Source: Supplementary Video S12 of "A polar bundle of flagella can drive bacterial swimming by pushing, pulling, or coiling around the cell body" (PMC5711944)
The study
The authors use high-speed fluorescence imaging of the flagella of the soil bacterium Pseudomonas putida, which carries a tuft of several helical flagella at one cell pole, to find out how the flagella are arranged and move as the cell swims and changes direction.

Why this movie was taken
Freely swimming cells stay in view only briefly, so cells that accidentally stuck to the microscope cover slip, with flagella still working, were used to follow flagellar movements in more detail. This is one such immobilized cell. Strain: KT2440 FliC S267C, whose flagellin carries an added cysteine so that the filaments can be labelled with Alexa 488 C5-maleimide; it spreads on soft agar like wild type. Bright signal is dye on flagella; the cell body is often slightly stained too. Single greyscale panel, inverted wide-field microscope, blue LED excitation, 71 frames of 153 x 157 pixels. Frame interval and scale for this file are not given; no clock or scale bar is visible in the frames supplied.

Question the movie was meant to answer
How are the flagella arranged relative to the cell body, and does their arrangement or shape change over time, and if so, how?

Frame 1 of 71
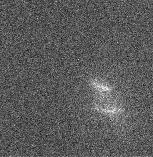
The system is one *Pseudomonas putida* cell, a rod driven by a tuft of helical flagella rooted at one pole. Each flagellum is a stiff flagellin filament joined by a flexible hook to a rotary motor in the envelope, which ion flow powers and which can turn either way. From work on other bacteria, rotation sense decides whether a left-handed helix pushes or pulls on the cell, and the load from motor torque and drag can bend the hook or switch the filament to another helical form. Because this cell is stuck to the glass, its motors' work should appear as filament movement rather than swimming, so the movie can test whether the tuft keeps one arrangement relative to the body.

At the start, the labelled flagellin is confined to a compact patch: two short, oblique, roughly parallel bands with fainter signal between them, and no distinct filament reaching far into the surrounding medium. The tuft is therefore probably held close to the body, and the bands could be successive helical turns passing across or around it. A short bundle seen beside a dye-stained body, or one tilted out of focus, would look similar. Neither the flagellated pole nor rotation can be judged from this single noisy frame.

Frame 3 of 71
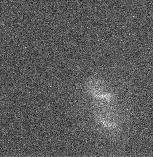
The flagella are probably turning, with the motors working against a body that is held in place. A rotating helix keeps its material in place while its crests travel along the axis, and the labelled flagellin behaves this way. Both oblique bands step the same way along the long axis of the patch, together covering on average about two-fifths of the band spacing over the two intervals, with the first step the larger. Faint signal remains at the trailing end, so the whole structure has not simply slid away.

This strengthens the earlier idea that the bands are successive helical turns, perhaps with only the half of each turn nearest focus appearing sharply. Wobble of a loosely stuck cell could still contribute. If the frames sample rotation without aliasing, this is roughly a fifth of a turn per frame. Motor direction remains unknown, because neither the flagellated pole nor the helix handedness is visible. The tuft stays compact, with no clear change in arrangement.

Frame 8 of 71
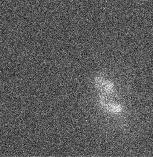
The flagella are probably still turning against the held body, so helical crests keep running one way along the tuft's axis. The upper of the two earlier bands advances in small steps by about half a band spacing over the five intervals. The leading band fades within two or three frames, and a new one sharpens behind at the opposite end. By now the two bright bands are joined along one side by fainter signal, as expected of one continuous helical filament or bundle seen from the side.

Replacement of crests within a confined region argues against a cell simply drifting or wobbling. My earlier fifth of a turn per frame does not hold here: the rate is nearer a tenth, if one band spacing is one turn and nothing is aliased.

The loss of signal at the leading end may mean that this part tilted out of focus or that the bundle changed shape. With no clear body outline, whether the tuft lies around the body or extends from it remains open.

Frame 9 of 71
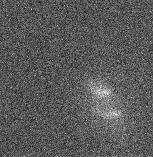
The flagella keep working against the held body, and their helical crests continue to run the same way along the tuft's axis. Both bands advance together by about a fifth of their spacing in this single interval. That is somewhat more than the average tenth of a turn I inferred up to frame 8, but single steps scatter this much and need not mean a faster motor.

The patch also shifts sideways as a unit. This belongs to a small, regular sideways sway of about three frames' period that is already present in the earlier frames, while a crest needs many more frames to be replaced. The sway is therefore more likely movement of the stage or camera than wobble of the bundle, and it leaves the travel along the axis intact. A fresh crest appearing behind would further favour rotation.

The bands are also dimmer and the link along one side is weaker, probably because parts of the filaments moved away from focus or blurred during the exposure. The tuft remains compact with two crests at similar spacing, so nothing yet indicates a new helical form or a rearrangement relative to the body.

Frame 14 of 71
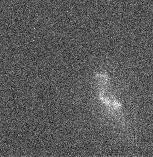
The motors keep turning the helix in the same sense, and the fresh crest that would favour rotation over wobble has now appeared. The upper crest advances by a little over half a band spacing over five intervals, while the old leading crest moves ahead and fades into diffuse signal. Behind them, faint flagellin gathers into a new crest, clearest in the current frame. This is the second such replacement, and the pace is again slightly more than a tenth of a turn per frame if nothing is aliased.

The new crest and the brighter one ahead now join through a side limb into a sinuous trace, as expected of one continuous helical filament or tight bundle. Their spacing is similar to before, so a switch of helical form is not evident. Signal reaches slightly further back, probably through tilt or focus. The body remains unseen, so wrapped and extended arrangements are still indistinguishable.

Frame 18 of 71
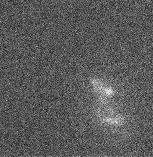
The motors keep driving the helix in the same sense, and the crest that gathered in frame 14 is now well established. Over four intervals it brightens and advances a little under half a band spacing, while the crest ahead travels slightly further. That is a mean of roughly an eighth of a turn per frame, if one spacing is one turn and nothing is aliased.

The two crests also lie somewhat further apart, and the leading band turns more squarely across the axis while the newer one becomes oblique. The bundle may be tilting or bending as it turns, or be slightly stretched. A switch of helical form is possible but less supported, since no new shape appears and blurred bands are hard to place.

The side limb joining the crests forms an open C at frames 15 and 16, then grows diffuse, probably as that part of the helix leaves focus. Broad bands crossing a dim interior would suit flagella coiled around the body, but a free helix could look alike.

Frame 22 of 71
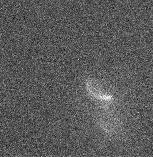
The motors probably keep turning the helix in the same sense, but crest travel is slower here. The rear crest advances only about a fifth of a band spacing over four intervals, nearer a twentieth of a turn per frame with the same assumptions. Motor speed may have dropped under load. Both crests also shift to one side together at frame 20 and back by frame 21, but this is the same three-frame sideways sway seen since the start, so it does not show a wobbling bundle and does not explain the slower travel along the axis.

The leading crest stays distinct to frame 20, then fades abruptly into diffuse signal, more like that end of the bundle tilting out of focus than gradual crest travel. The rear crest now turns more squarely across the axis and joins a faint limb curving backward, perhaps the start of the next turn.

The leading band's squarer angle at frame 18 was gone by frame 19, so it was probably rotation phase, not a lasting bend or switch of helical form. Wrapped and extended arrangements remain unresolved.

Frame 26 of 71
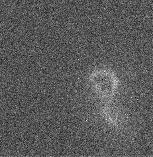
The flagella stop their steady forward crest travel here and change shape, the first clear departure from regular rotation. Frames 22 to 24 show the rear turn straightening from a shallow C into an oblique bar while its crest nearly halts. By frame 25 the bright stretch has shifted backward, against the earlier direction of travel, and by frame 26 the flagellin forms an open ring about as wide as the bar was long, with a diffuse tail trailing ahead of it.

The motors have possibly slowed and reversed, with the changed torque loosening or tilting this turn so that it is seen more nearly along its axis. In other polarly flagellated bacteria, reversal can accompany wrapping or unwrapping around the body, so a rearrangement may be starting. A rocking cell could produce a similar tilt, and two intervals of backward shift do not prove reversal. The slow crest at frame 22 may have been an early sign, but this remains a guess.

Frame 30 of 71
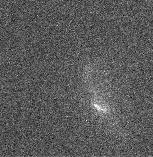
The flagella have probably reversed their helical wave: crest travel now runs opposite to the early frames, which strengthens the reversal I guessed at frame 26. As the open ring flattens at frame 27 and fades by frame 28, the faint tail ahead of it condenses into a curved limb. That limb shifts backward at each interval to frame 30, by about a fifth of the earlier band spacing per frame, so the reversed wave is no slower than the forward one.

The coil also begins to leave its old place. Flagellin now reaches about half a band spacing beyond the rear end that had stayed nearly fixed through frames 1 to 24, while the far front end loses signal. Reversed motors could drive the turns backward and loosen the end turn, which would make the two-frame ring an early sign of loosening rather than only a tilted view. Faint signal remains ahead of the limb, so the bundle has not simply slid back as a unit.

The limb shortens and brightens into a compact bar, probably because this turn came into focus or several filaments aligned along the line of sight. A switch of handedness or body rocking could also contribute to the backward wave. With no visible body outline, unwrapping cannot yet be claimed.

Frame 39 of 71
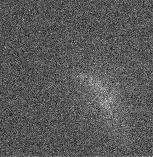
The tuft has probably opened from a compact, sharply banded coil into a longer, looser arrangement, and the motors' wave can no longer be followed as clear crests. The backward travel continues at its steady pace to frame 34, so it lasts about eight frames in all. The compact bar steps back through frames 31 and 32 and then spreads into a diffuse patch. The signal over the former front end of the coil has now fallen by about a third since the early frames, more than the whole structure has dimmed, so flagellin has withdrawn from that end.

From frame 35 the filaments form a long oblique streak with a narrow rear arm, broader in the middle and fading ahead. This form lasts to frame 39, unlike the two-frame ring. The brightest part drifts forward by about half the old band spacing while the rear arm stays nearly in place. One weak patch cannot show a second reversal, and it may be a part of the loosened tuft coming into focus.

After motor reversal, a tuft coming off the body, or its filaments separating, could produce this lengthening. Tilt out of focus and motion blur could also hide the turns. The unseen body outline leaves unwrapping a guess.

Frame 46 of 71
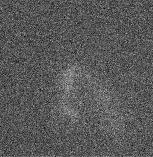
The tuft has opened sideways from its rear end, a clearer rearrangement than the lengthening at frame 39. The long streak persists to frame 41, but by frame 43 its rear end has widened into a loop. At frame 44 the flagellin forms an arch, with a new limb folding back beside the old one. At frame 45 the new limb sharpens into a bent, angular arc, set apart from the old limb by a dim gap. It stays there at frame 46, though blurrier.

Flexible hooks at the pole, loaded by the turning motors, could let part of the bundle swing out this way. The old limb, broad, diffuse and nearly fixed, might be the stained body, with flagella leaving it, or the rest of the tuft. The first reading favours unwrapping, but a single large helical turn tilted into view could also form the arch. The loop's outline outlasts the ring at frame 26, so a brief tilt is less likely. Motor direction cannot be read here.

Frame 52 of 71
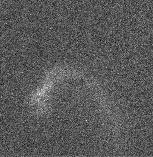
The tuft has probably swung out as one working bundle, hinged at the arch. Its limb turns outward about the nearly fixed arch while the broad, diffuse limb stays in place, so the gap between them widens and the limb's free end moves steadily away until frame 52. That fits flagella leaving a dye-stained body, with the arch near the flagellated pole, and weakens the single tilted turn I considered at frame 46.

The bundle is now a slender, kinked line, only about two-thirds as wide across its axis as the early coil. Loss of focus would broaden it, so the filaments have probably switched from a wide coiled form to a narrower helix while coming off.

The motors are still turning: a bend forms near the arch at frame 47 and moves toward the free end by frame 49, another forms at frame 50 and moves outward at frame 51. That suggests about a third of a turn per frame, if nothing is aliased. If the arch is the attachment point, this outward wave would push on the body. The limb blurs at frame 52, probably through focus or motion. Unwrapping is now my favoured reading.

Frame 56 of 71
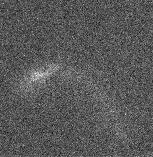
The tuft probably keeps swinging away from the body as one bundle. Its limb turns about the arch from a steep fold to a shallow slant, opening the angle with the broad, diffuse limb from roughly 75° to about 100°. That second limb holds nearly the same line, so most of the motion belongs to the bundle, as expected if flexible hooks at the pole are being bent. This supports unwrapping, though the bundle is not yet in line with the presumed body.

The motors probably still turn the helix. The bundle shows a sharp bend partway out at frame 53, straightens at 54, then bends again in nearly the same place at 55; by 56 the brightest part lies slightly further out. Such alternation would fit about half a turn per frame, where wave direction cannot be read, so my earlier third of a turn and outward, pushing wave are less secure. Wobble could also contribute. The arch dims by frame 56, probably through focus rather than detachment.

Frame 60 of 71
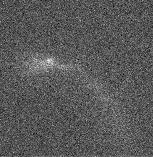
The tuft probably continues to unwrap, swinging from beside the body toward a position extending away from the pole. The bundle turns about the arch until it lies across the field at frame 60, opening its angle with the diffuse limb from about 100° to roughly 130°, while that limb keeps the same line. Bending obscures the bundle's own axis through frames 57 to 59, but its centre swings about the arch by a few degrees in every frame, so the swing itself is steady.

The arch reappears as a continuous link between bundle and limb by frame 60, supporting my view that it dimmed through focus rather than detachment.

The motors probably still turn the helix. The bundle is nearly straight at frames 56 and 58 but kinked at 57 and 59, which extends the earlier alternation and fits about half a turn per frame; at 60 its bright crest sits nearer the arch. Sampled this coarsely, the wave could be running either way, so pushing or pulling cannot be judged in these frames.

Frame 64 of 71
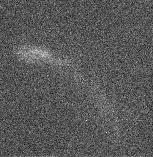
The tuft probably continues its swing away from the body, bringing bundle and body closer to one line. The bundle tilts further about its base while the diffuse limb keeps nearly its earlier line, so the angle between them opens from roughly 130° to about 145° and the sharp arch relaxes into a gentle curve. Easing of bend at the hooks would fit this, but no hook is resolved.

The motors probably still turn the helix. Flagellin concentrates into a compact crest at frames 60 and 62 and spreads along the bundle at 61 and 63, near half a turn per frame. At frame 64 the crest does not sharpen again, so the rate may not be exactly half a turn, or wobble and focus interfere. The crest lies slightly further out at 62 than at 60, but the sampling leaves wave direction ambiguous.

The limb is fainter and longer than the bright bundle, so it may include flagella out of focus as well as body. Unwrapping remains favoured but inferred.

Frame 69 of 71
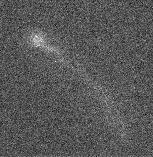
The tuft has nearly reached an extended form. The bundle and the fainter limb now make one gently curved line, their angle opening from about 145° to roughly 160°. Most of the change is again in the bundle, which tilts toward the limb's line and becomes slightly narrower. This fits hooks unbending as a wrapped tuft straightens out.

The motors are probably still turning. The bundle's shape repeats about every three frames: broad and elongated at frames 64 and 67, a bright far end with a second patch behind it at 65 and 68, and a compact crest at 66 and 69. That suggests about a third of a turn per frame, or two-thirds if aliased, rather than the half turn I favoured at frames 56 to 64. The whole image also sways at a three-frame period, so the rhythm alone is weak evidence. The bright crest shifts several times further than the sway, however, so rotation remains the better explanation. Pushing or pulling cannot be judged here.

The limb's small three-frame changes match the sway and need no rotation. It has kept one line since the swing began, while the bundle turned through more than a right angle about its end. That is the behaviour of a stuck, faintly stained body, perhaps joined near the arch by the basal flagella, and it strengthens unwrapping.

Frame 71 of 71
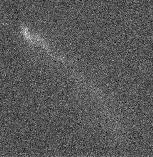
The tuft ends the movie in a nearly straight, extended form, its motors probably still turning. The bundle is fairly compact and narrow at frame 70, then at 71 shows a bright, steeper far end with a second patch behind it, as at frames 65 and 68. Frame 70 fits the earlier order less well, so about a third of a turn per frame is a tentative rate. Bundle and limb keep an angle near 160°, so the swing has probably almost finished. The limb keeps the line it has held since the swing began, as expected of the stuck body.

Across the movie, a compact, banded coil gave way to this extended bundle after crest travel reversed. The likeliest account is a tuft first wrapped around the body, which motor reversal loosened and unwrapped. The bundle is now less than half as wide as the early coil, so the filaments have probably also changed from a coiled to a narrower helical form. The outward-moving bends at frames 47 to 51 make pushing the likelier final mode. Faster apparent rotation than the early tenth of a turn per frame could reflect less drag in a slender helix away from the body and glass, but aliasing prevents a firm comparison.

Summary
*Pseudomonas putida* swims by turning a polar tuft of stiff helical flagella. Flexible hooks couple the filaments to reversible motors; in this species counterclockwise rotation pushes the body, and clockwise rotation pulls or wraps around it (PMC9765564). Here the body is held to the glass, and labelled flagellin shows the tuft changing from compact to extended. Times are frame numbers, as no interval is given.

In frames 1–22 the tuft is a compact helical coil. Its crests run one way, away from the end where the arch later forms, at slightly more than a tenth of a turn per frame, slowing near 22, and new crests replace old ones. In frames 24–27 crest travel stalls and a ring appears briefly. To frame 34 the wave runs backward at about a fifth of a turn per frame, probably because the motors reversed. Meanwhile flagellin extends past the coil's rear end and withdraws from its front. By 35–39 the coil has loosened into a long streak. A loop opens at one end by 43, becoming an arch at 44. From 46 to 69 a slender bundle swings out about that arch until it nearly lines up with the fainter limb. It keeps changing shape to frame 71, so the motors are probably still turning.

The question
Yes, the arrangement and probably the shape change. Flagellin forms a compact, banded coil (frames 1, 14), reorganises (24–46), swings out (46–69) and ends as an extended bundle (71). The faint limb keeps one line while the bundle turns about its end, and the coil lay over the same region. In companion recordings a similarly placed faint rod stays put while the bundle extends or wraps. The limb is therefore most likely the stained body, with the flagella first wrapped around it, then unwrapped to extend from the pole at the arch. No frame resolves the body outline sharply. The bundle narrows from the coil's width to about two-thirds at 47–52 and less than half at 70–71. In a companion recording a tuft that stays coiled remains about as wide as this coil when extended, so a switch from coiled to a narrower helix is likely. Bends moving outward at 47–51 favour pushing, but later frames sample the wave too coarsely to confirm it.

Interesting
1. Backward crest travel (frames 25–34) precedes the sideways opening (43–44). Reversal may first loosen the coil while it is still on the body, and the tuft may leave only after a delay. Simulations of such a cell unwrap smoothly only if the motor pauses before reversing (PMC9021275); here crest travel nearly stalls only briefly, at 22–24. Confidence is moderate for the order and low for the cause. Two-colour imaging of body and flagella at higher frame rates could time both steps.

2. The bundle swings out as one unit about a nearly fixed arch (46–69), already narrower than the coil. The helix may change form before or while it straightens. Confidence is moderate for the joint swing and narrowing, and low for the hook's role. Sparse filament labelling and mutants with altered hook length or stiffness would test it.

3. Apparent rotation rises from about a tenth to perhaps a third to half of a turn per frame (47–71). Less drag on a slender helix away from body and glass, or a direction-dependent motor speed, could cause this. Confidence is low because of aliasing, and because the whole image sways at a three-frame period that resembles the late rhythm. Faster imaging in media of different viscosity, for both rotation directions, would separate these.

